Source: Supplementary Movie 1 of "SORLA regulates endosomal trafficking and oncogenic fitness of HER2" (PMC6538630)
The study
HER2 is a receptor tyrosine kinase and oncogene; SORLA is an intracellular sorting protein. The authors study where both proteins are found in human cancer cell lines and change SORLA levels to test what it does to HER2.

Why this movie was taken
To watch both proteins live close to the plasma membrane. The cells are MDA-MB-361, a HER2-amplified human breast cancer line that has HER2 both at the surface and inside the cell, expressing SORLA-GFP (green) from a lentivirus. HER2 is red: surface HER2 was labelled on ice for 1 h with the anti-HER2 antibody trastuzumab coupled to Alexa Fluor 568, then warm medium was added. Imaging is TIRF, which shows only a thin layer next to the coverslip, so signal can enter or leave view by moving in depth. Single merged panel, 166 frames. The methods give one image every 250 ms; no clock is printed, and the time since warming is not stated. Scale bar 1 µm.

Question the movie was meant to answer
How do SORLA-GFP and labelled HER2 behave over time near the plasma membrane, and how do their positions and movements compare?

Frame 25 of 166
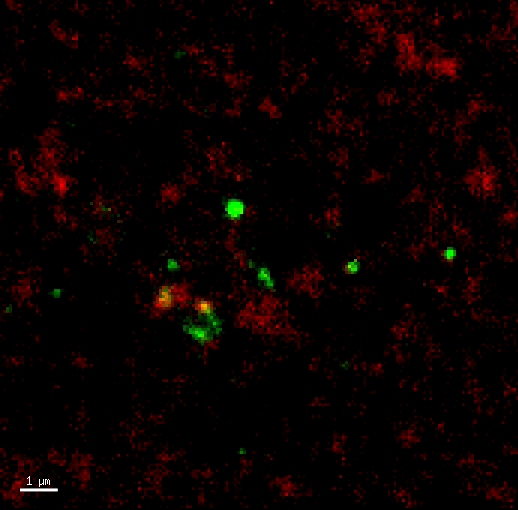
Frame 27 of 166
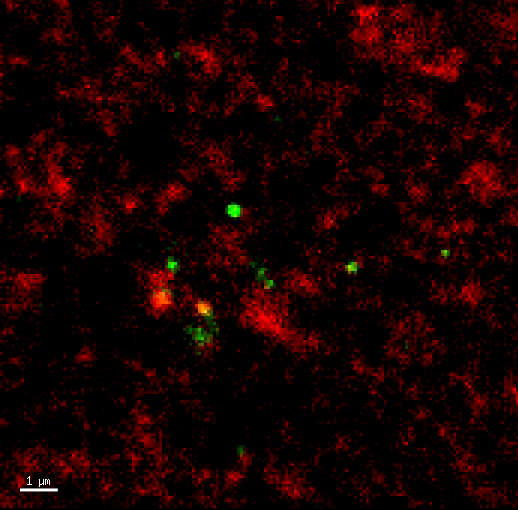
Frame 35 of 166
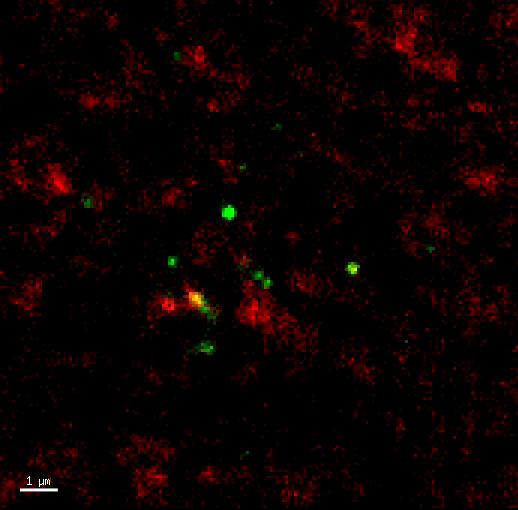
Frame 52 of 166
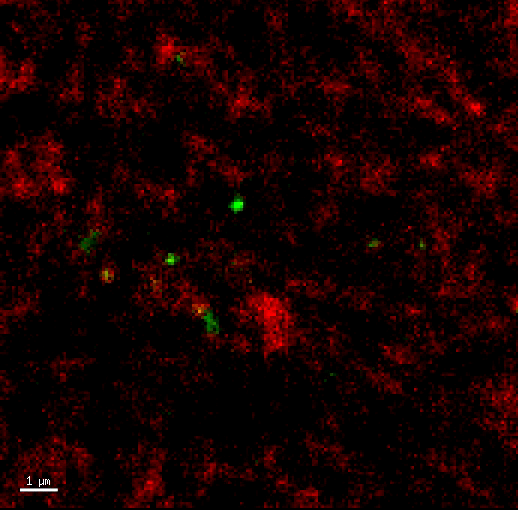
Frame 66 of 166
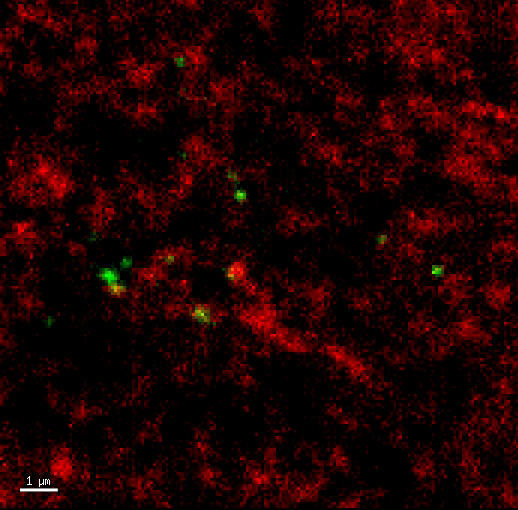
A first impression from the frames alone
A nearly immobile, HER2-poor SORLA punctum persists for about 34 s while HER2-bearing structures repeatedly come beside it. In most sampled frames from 24 to about 161, a SORLA punctum lies within a few tenths of a micrometre of one position, while most other carriers move, fade or leave. It rarely shows HER2 of its own. HER2-rich structures appear next to it several times: the early lobe (frames 24-57), an HER2 structure with a SORLA edge (about 85-95), and the shared compartment that emerges at 142 and later pivots. The notes treat these as separate events. Seen together, they suggest a fixed site where HER2 endosomes dock, such as a cortical tether, a microtubule end or crossing, an ER contact or a static sorting endosome. The recurrence is seen; the docking role is inferred. The region is crowded with HER2, so chance visits are the main alternative.

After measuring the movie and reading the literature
A long-lived SORLA spot beside a HER2-rich patch
In one movie, one small SORLA spot stays within about 0.6 micrometres for 37 seconds near the cell surface; HER2 structures gather on one side of it, but they come really close only twice, which is no more than chance, so it is not shown to be a docking site.

The test most needed, a structural or organelle marker in further cells, cannot be run. What follows rests on one punctum in one movie.

SORLA is a sorting receptor that returns cargo from endosomes. The first reader saw a small SORLA spot that stayed put while HER2 structures came beside it, and suggested a docking site.

The spot is real. It is linked in 149 of 149 frames from 18 to the end at 166, 37 s, within about 0.6 um. Without any linking, a spot is there in 145 of 146 frames and never jumps more than 0.20 um. It is the longest of 23 SORLA tracks. It drifts slowly and carries little HER2. Being confined is ordinary here: 17 of the 23 tracks are similarly confined.

The visits do not establish a hub. Bright HER2 comes within 1 um in six bouts, but within 0.6 um in only two, of about 1 s each. At 0.6 um that is not significantly above places with equal local HER2 (P about 0.2). Strong artificial visits were found in every trial by occupancy and bout count, though rarely by dwell time, so a weak effect could be missed.

Some results go the other way. At 0.8-1.0 um HER2 is enriched (P 0.02-0.04 for occupancy at 0.8-1.0 um and bouts at 1.0 um, uncorrected over 27 comparisons). This HER2 lies on one side: a circle chosen in half the movie contains 91-100% of near detections in the other half. A HER2 lobe was already about 1 um away in frames 5-18. Yet the closer part of the zone was occupied in 12% of frames 1-17 and 46-47% afterwards. With one arrival and one lobe, I cannot say whether HER2 came because of the spot. A HER2-rich zone with a SORLA carrier at its edge is the simplest account, at about 0.6; docking is kept at 0.12.

One late event is suggestive. From frame 142 a HER2- and SORLA-bearing compartment touches the spot, then stays 0.45-0.76 um away at nearly constant angle to the end, about 6 s. Fast movements are only weakly related (r=0.29, P=0.05; x steps opposed). A contact is possible, not shown.

The source paper describes short-lived structures and lateral movement, shows a 1.5 s TIRF series in Supplementary Fig. 1g, and quantifies neither. Movie 2 is deep confocal and cannot test this. Tethering of recycling vesicles under the membrane is already known for transferrin receptor, and kiss-and-run on sorting endosomes for other cargo. What remains is a description of one long-lived SORLA carrier.

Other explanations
1) Fixed docking or tether site that recruits HER2 endosomes: 0.12. For: longest track, excess at 0.8-1.0 um, nearer occupancy 12% before and 46-47% after arrival. Against: only 2 of 6 bouts come within 0.6 um, no significant excess there, no merging or transfer measured. 
2) Real transient contact, or two parts of one clustered endosome, with the final compartment (142-166): 0.15. For: touching in 143-146, distance 0.45-0.76 um, angle 93-122 degrees over 28 frames. Against: with slow drift removed r=0.29, time-shift P=0.05; x steps anticorrelated (-0.44), y steps correlated (+0.48); 1 event, near the resolution limit. 
3) Successive unrelated SORLA puncta: 0.05. Against: 145 of 146 frames without linking, largest step 0.20 um. Replacement at a dim frame is not excluded. 
4) Other or artefact (dirt, hot pixel, depth change mimicking visits): 0.08. Against dirt: it appears at 18-21, drifts and fluctuates; TIRF depth changes can still mimic visits.

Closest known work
Nearest: PMC4571095 (opened in passages): Rab11, exocyst and SNAREs act in tethering and fusing transferrin-receptor recycling vesicles beneath the plasma membrane, by TIRF. Same: recycling carriers held under the membrane. Differs: cargo, no SORLA or HER2. 
PMC6538630 (source, opened in passages): SORLA and HER2 co-traffic; SORLA on EEA1/VPS35/Rab11 structures; no static site. 
PMC9359993 (opened in passages): Rab5 and Rab11 vesicles kiss-and-run on sorting endosomes through FERARI; nearest to the docking reading; no SORLA or HER2. 
PMC9845747 (review, opened in passages): a relatively immobile perinuclear pool and dynamic peripheral endosomes. 
PMC3423385 (opened in passages): GLUT4 vesicle fusion sites correlate with microtubules in TIRF; cites work on halting and tethering of GLUT4 vesicles. 
PMC10161044: opened, no match to the search words. 
Nine searches returned no static SORLA site for HER2. Left as new: only the description of one 37 s confined SORLA-GFP punctum in this cell line.

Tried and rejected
Z-scored and low-threshold visit counts: 45-100 red spots per frame, so chance dominates. The red>35 density-matched test failed its injection control (P 0.27-0.48) and is not used as evidence. Whole-field and nearby-ring nulls gave P=0.003 for 6 bouts at 1 um; density matching weakens this to 0.017. My first claim that the HER2 patch clearly predates the punctum was narrowed after the held-out circles gave 12% prior occupancy. The zone is HER2-rich against random circles (P=0.008 for 48% or more), which does not say why. Raw y correlation of 0.94 rejected as proof of linkage because both drift slowly.

